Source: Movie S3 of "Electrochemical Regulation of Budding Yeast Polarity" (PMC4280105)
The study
The authors grow budding yeast (Saccharomyces cerevisiae) in microfluidic channels, apply an external electric field, and ask whether and how the field affects where cells grow. Cells are filmed either budding or treated with the pheromone α-factor, which makes yeast grow a mating projection (a "shmoo").

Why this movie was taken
It tests a change of field direction during growth. Cells are in α-factor and an electric field; the field is reversed after 140 min. The matching figure panel describes a wild-type cell; the movie caption does not give the genotype or field strength (other experiments in that figure used 50 V/cm). Transmitted-light images, apparently phase contrast, with no fluorescent marker. Single panel. The arrow labelled E shows the field direction, + marks the anode side and - the cathode side; at the start + is on the left, at the end on the right. The printed clock (hours:minutes:seconds) runs from 0 to about 4 h 51 min. No scale bar is visible in the frames supplied.

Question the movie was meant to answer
Where does a pheromone-treated cell grow relative to the field, and does anything change after the field is reversed?

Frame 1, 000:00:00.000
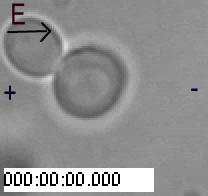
Two budding yeast cells lie in contact, and neither has visibly chosen a growth site yet. The fully framed cell is almost round, with an even edge and no bud or projection toward either electrode. The paler, rounded area inside it is probably the vacuole. Its neighbour touches it on the anode-facing side; they could be mother and daughter, but a still frame cannot show that.

In other work, α-factor binds the receptor Ste2 on MATa cells and activates a G protein and a MAP-kinase cascade, which arrests the cell in G1. Gβγ, with Far1 and Cdc24, helps concentrate active Cdc42 in one membrane patch. Formin-built actin cables then deliver secretory vesicles there, and local wall remodelling lets turgor push out a shmoo. Normally a pheromone gradient from a mating partner guides that patch, together with internal landmarks such as the last bud site.

Here the field supplies an external axis. It should slightly hyperpolarise the membrane facing the anode, depolarise that facing the cathode, and may drag charged surface proteins sideways. The test is whether this biases the polarity site, and whether an established tip can turn, or a new one form, after reversal. The round shape gives a nearly unbiased starting point, although the neighbour's contact could block or mark one side.

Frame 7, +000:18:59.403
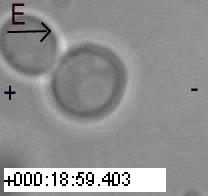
The cell has not yet turned pheromone and field into visible polarised growth. After 19 minutes its outline is still smooth and almost round, with no bulge toward either electrode. Its apparent size has barely changed, and a small focus shift could account for the difference, so isotropic swelling cannot be claimed.

The lag probably lies in the growth machinery. The field should alter membrane potential in well under a second, and in other work pheromone signalling starts within minutes, whereas a shmoo needs G1 arrest, new gene expression, a stable Cdc42 patch and enough secretion to deform the wall. A patch could already be forming or wandering, but without a marker it would be invisible here.

Inside, the paler area, probably the vacuole, now lies off centre toward the cathode-facing, lower part of the cell. Vacuoles move and remodel readily, so this does not predict the growth site. The neighbour stays attached and is also unpolarised where it can be seen.

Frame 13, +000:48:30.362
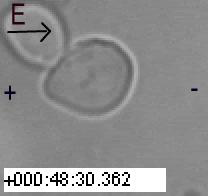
The cell has broken symmetry and begun polarised growth toward the anode. Between 19 and 48 minutes its round outline became a blunt pear whose narrow end faces the anode just beside the neighbour, while the cathode-facing side stayed broadly rounded. The cell also looks larger, though a focus change makes the exact gain uncertain.

Cdc42 has probably settled in a patch at the narrow end and is steering secretion and wall remodelling there. This membrane should be hyperpolarised by the field, fitting the published finding that mating projections favour hyperpolarised sites. There, membrane potential was proposed to position Cdc42 through negatively charged lipids such as phosphatidylserine.

One cell cannot prove that the field chose the site. The bulge lies close to the contact, so an old division-site landmark could have biased it, and the neighbour pressing on one flank could exaggerate the taper. It is still a broad, early projection.

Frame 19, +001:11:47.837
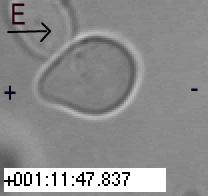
The cell is turning its early bulge into a true mating projection, and growth remains directed at the anode. Over these 23 minutes the narrow end moved modestly further that way, and the flank away from the neighbour changed from convex to slightly concave, marking a shoulder between tip and cell body. The cathode-facing end stayed broad, with no competing projection. Its small outward shift could be focus or drift.

That concave shoulder weakens the idea that pressure from the neighbour made the taper, because it formed on the free side. It suggests that wall is being added mainly at a narrowing tip, probably because a persistent Cdc42 patch keeps drawing actin-guided secretion there. An old division-site bias remains possible.

The neighbour has shifted along the shared flank and lies out of focus, so its own polarity cannot be judged. The field has not yet been reversed, so this anode-facing tip is what the reversal will challenge.

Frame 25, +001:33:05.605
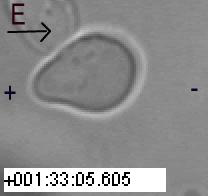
The cell keeps extending the same anode-facing projection and is setting it off more sharply from the body. In 21 minutes the tip advanced by only about a twentieth of the cell's length, but the free flank became clearly concave, and the flank beside the neighbour began to curve inward too. The dark margin at the cathode-facing end hardly moved; its wider bright halo is probably focus, not growth.

A neck emerging on both sides suggests that new wall is being added mainly at the tip while the body's wall stays put. A Cdc42 patch held in place by positive feedback and actin-guided secretion would do this, and the steady field may help to anchor it. The tip is still broad, so the patch may be wide or may wander within the tip.

The field has not yet been reversed, so persistence cannot be separated from continued guidance: polarity memory and the field both favour this site.

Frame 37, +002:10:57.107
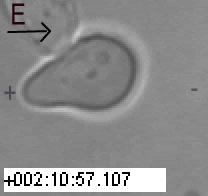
The cell keeps building the same projection toward the anode, now clearly a shmoo with a long, tapered neck. Over 38 minutes the cell lengthened by about a tenth, almost entirely at the tip, while the cathode-facing wall stayed nearly in place. That pace is close to the previous interval's, so extension looks steady. It fits a lasting Cdc42 patch feeding secretion and wall remodelling to one site, with the body's older wall expanding little.

The tip has also shifted away from the neighbour. The patch may have moved within the broad tip, but both flanks moved the same way and the neighbour now presses closer, interrupting the bright halo at the contact. A push or slight rotation of the whole cell could therefore explain it, so this is not firm evidence of steering.

Reversal is due about nine minutes from now. The cell enters it with one established tip on the anode side and no rival site visible.

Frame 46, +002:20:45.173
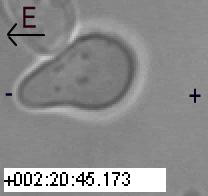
The cell carried its established projection right up to the reversal, so the growth seen here belongs to the original field. In just under ten minutes it lengthened by about 3%, close to its earlier pace, and the free flank became more deeply concave. The tip moved further than that, but the rear margin moved slightly the same way, so part of its advance is a small shift of the whole cell. Dark granules inside have rearranged, one now lying in the neck; transport, drift or focus could explain that.

The field is now marked as reversed, less than a minute after the nominal 140 min, too soon for a growth response. The membrane-potential bias should already have flipped: the tip now faces the cathode and should be depolarised, while the broad rear is hyperpolarised. Field and polarity memory now oppose each other. Continued straight growth would favour the existing Cdc42 patch and its actin-guided secretion; turning or a second projection would show that the field can still redirect polarity.

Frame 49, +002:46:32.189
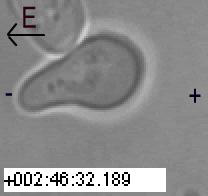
The cell goes on extending its existing projection 26 minutes after reversal, although the tip now faces the cathode. It lengthened by about 6%, slightly slower at most than before. The tip seems almost stationary only because the body and neighbour shifted together toward the new anode; measured from the shoulder, the projection is longer. That joint shift is probably passive, perhaps the reversed field tugging on loosely held cells, and is not growth.

The broad rear, now presumably hyperpolarised, keeps its smooth outline, with no second projection. The flipped field has therefore not visibly dismantled the old growth site. Positive feedback around Cdc42 and actin-guided secretion probably hold it there.

The new change is at the tip, which droops slightly away from the neighbour as the free flank hollows further. Growth may be shifting to one side of the tip, an early sign of turning, but it does not yet point to the anode, and ordinary patch wandering or slight rotation could explain it.

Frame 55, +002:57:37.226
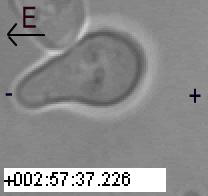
The cell still grows at its original tip almost 38 minutes after reversal, so the old site continues to outcompete the newly favoured side. It lengthened by roughly 2% in 11 minutes, close to its earlier pace, though this is near the limit of what the blurred edge allows. The rear, now facing the anode, stays smooth, with no rival projection. Cell and neighbour shifted sideways together, which is passive movement rather than growth.

The slight droop of the tip has not clearly increased relative to the body, so the possible early turn remains unconfirmed. The tip's margin has become paler than the body's. Changing wall or cytoplasm at the growing end could contribute, but a tip tilting out of focus is enough to explain it.

The dark granules seen in the neck are gone, and dark bodies now lie in the main cell body. Organelles may have moved back, or different ones may have come into focus; neither shows that Cdc42 has left the tip.

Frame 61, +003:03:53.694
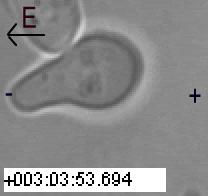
The cell still holds growth at its original, now cathode-facing tip 44 minutes after reversal, and the smooth anode-facing rear has produced no rival projection. In six minutes it lengthened by about 2–3%, little more than the edge blur, so extension is probably continuing but no change in rate can be claimed. The Cdc42 patch and its actin-guided secretion have probably stayed within this tip.

The tip bulges slightly further from the neighbour and the free flank is marginally more hollow. This would fit a patch sliding to one side of the tip, but a turn remains unproven.

The tip margin is dark again, so its earlier paling was probably focus or tilt rather than a changing wall. Cell and neighbour have now shifted together toward the cathode, opposite to their earlier move, which weakens my suggestion that the reversed field was tugging them. A small dark body, probably an organelle or granule, is again visible in the neck.

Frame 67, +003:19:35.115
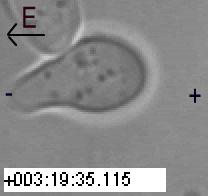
The cell has probably begun to lengthen at its anode-facing rear, 44 to 59 minutes after reversal. From reversal to 3:04 the rear wall kept the same distance from the neck and the contact with the neighbour, to within about 1% of cell length. In these 16 minutes it moved out by roughly 4–5%, although neck and contact shifted slightly toward the cathode, so drift cannot account for it. The rear is still smooth and broadly rounded, with no separate bump or taper.

A second Cdc42 patch may therefore be forming at this membrane, presumably hyperpolarised since reversal, with secretion still spread over a wide area. The old, cathode-facing tip shows no clear gain relative to the neck, but its margin has faded too much, probably by tilting out of focus, to exclude a small one.

The body has shifted slightly away from the neighbour while the tip has not, so the tip droops less relative to the body. A slight pivot would explain this, and it weakens my suggestion that the droop was an early turn; a pivot about the neck would not by itself lengthen the rear.

More dark granules, perhaps lipid droplets or vacuolar deposits, are distinct in the body and neck. Those in the neighbour look sharper too, so focus probably reveals them.

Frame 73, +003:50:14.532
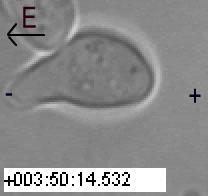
The cell is now clearly growing at its formerly quiet rear, on the side facing the anode, and has shaped it into a blunt, tapering bulge. The shoulder, neighbour and old tip all shifted slightly toward the cathode while the rear wall advanced the other way, a net gain of about 7–8% of cell length in 31 minutes. This confirms the slight lengthening suspected at 3:20 and cannot be drift. Body width hardly changed, which argues against general swelling; a slight roll could exaggerate the taper.

A second Cdc42 patch has probably become established at this newly hyperpolarised membrane, narrowing secretion and wall remodelling enough to give the end a taper. The old tip moved little relative to the neck, so growth there has probably slowed or stopped, perhaps because the sites compete for polarity proteins: in budding yeast, competition between Cdc42 clusters usually leaves one winner (PMC8116050). Its faded margin hides small gains, however.

The field thus appears to have recruited a new site rather than turned the old tip. That resembles cells in steep α-factor doses, which abandon a misdirected projection and make a better aligned second one (PMC2586657). The rearranged granules may reflect focus as much as transport.

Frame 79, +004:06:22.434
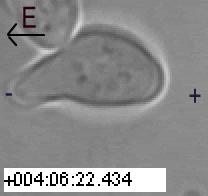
The cell keeps growing at its new anode-facing end, which strengthens the case for a second polarity site there. In 16 minutes the neck, neighbour and old tip all shifted toward the anode by a similar amount, so that part is passive movement. The rear wall advanced about twice as far, a net gain of roughly 3% of cell length. The flank on the neighbour's side of this end has straightened, and the bulge is more tapered and slightly lopsided, though it still lacks a neck.

The old tip is now better defined and shows no clear gain relative to the neck, so its growth has probably slowed or stopped, although the focus change limits that comparison. The new site, presumably hyperpolarised, has probably captured most of the Cdc42 and secretory traffic, with wall remodelling still spread over a broad patch. The old projection persists because its wall is rigid, even if its polarity patch has gone.

The dark granule near the new end is no longer visible there, but focus or random movement could explain that.

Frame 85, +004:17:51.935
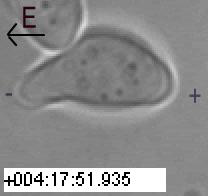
The cell is narrowing its new anode-facing outgrowth into a blunt cone, about 118 minutes after reversal. Cell, old tip and neighbour all shifted toward the anode, but the new end moved further, leaving a net gain of roughly 2% of cell length in 11 minutes. That alone is near the measurement limit, but it continues the earlier trend and comes with a clear shape change. The flank on the neighbour's side is now almost straight, and the apex lies closer to the free flank.

The second Cdc42 patch is probably tightening, or settling off centre, so secretion and wall remodelling concentrate near this apex. A slight roll could add to the asymmetry, since the body also looks marginally narrower. No concave neck has formed yet.

The old tip gained nothing detectable relative to the neck, supporting a stall there, though its shape persists. Granules sharpened in the neighbour as well, so focus probably explains their appearance.

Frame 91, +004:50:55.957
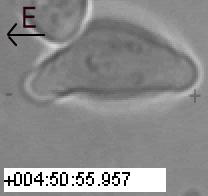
The cell has turned its second, anode-facing outgrowth into a clear tapered projection and now has projections at both ends, about 151 minutes after reversal. Over 33 minutes the neck, neighbour and old tip all shifted toward the anode, but the new tip moved much further, leaving a net gain of roughly an eighth of cell length. That is somewhat faster than the first projection grew before reversal. Body width barely changed, so secretion and wall remodelling are probably concentrated at the new apex by a second Cdc42 patch.

The old tip shows no gain relative to the neck, though its changed focus hides small movements. It probably remains as rigid wall after losing the competition for polarity proteins.

The cell thus grew toward the anode both before and, after a delay of roughly an hour, following reversal, by adding a site rather than turning the old tip. In other work, prolonged α-factor also causes successive projections without any field (PMC2735001), and in pheromone gradients a second projection tends to be better aligned than a misdirected first (PMC2586657). The field may therefore have chosen the second site's position without triggering it; one cell cannot decide.

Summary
Α-Factor makes a MATa cell stop dividing and grow a mating projection, probably by gathering active Cdc42 in one membrane patch that directs actin-guided secretion and wall remodelling. The field should hyperpolarise the anode-facing membrane, which may bias where that patch forms. The cell was round at 0:00 and still unpolarised at 0:19. By 0:48 it bulged toward the anode, and it extended that projection steadily until reversal at about 2:20. The established tip then kept growing although it faced the cathode, clearly to 2:46 and probably to about 3:04, while the rear stayed put. Between 3:04 and 3:20 the rear, now facing the anode, probably began to lengthen; by 3:50 it clearly tapered. It became a blunt cone by 4:18 and a clear second projection by 4:51. The first projection persisted but showed no measurable gain after about 3:20. The cell therefore redirected growth by adding a site, not by turning its tip.

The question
Partly. This cell grew toward the anode both before and after reversal. The 1:33 frame shows the first anode-facing projection; 2:46 shows it still extending with no rival site; 3:20 shows the opposite end slightly longer; 3:50 shows it tapering; 4:51 shows the second projection. The sequence of shapes is clear, but the cause is not. The first site lay near the neighbour's contact, where an old division landmark could have guided it. Companion movies weaken that: wild-type cells whose contacts lie across the field or on the cathode-facing side also project toward the anode (Movies S2 and S6). In Movie S2, two cells in an unreversed field keep rounded cathode-facing ends for 3 h, but that record stops before the time this cell's rear grew. Prolonged α-factor can also trigger successive projections without a field (PMC2735001). With one measurable cell and no marker for Cdc42 or membrane potential, the movie fits field guidance but cannot prove it.

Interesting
First, the cell appeared to grow at its two ends in turn: the rear was still while the old tip extended, and the old tip showed no measurable gain once the rear grew. The sites may compete for polarity proteins, as Cdc42 clusters do in budding yeast (PMC8116050). I am moderately confident in the handover, since focus blurred the old tip, but less so in the cause. Imaging Cdc42-GTP and Exo70 through reversal would test it.

Second, the new site first showed 44–59 minutes after reversal, against 19–48 minutes for the first site from the start of the movie. The ranges nearly overlap, so an existing patch may delay its rival only a little, if at all; the field and pheromone may also have been applied before the first frame. Reversing the field at different times, with unreversed controls followed for 5 h, would separate reversal from a built-in switch.

Third, the cell made a new projection instead of bending the old one. In α-factor gradients, broad projections bend at lower doses, whereas at higher doses cells abandon a misdirected projection and make a second, better aligned one (PMC2586657). The field may act through the same choice. My confidence is low, because the dose here is not given. Repeating the reversal at several α-factor doses would test it.

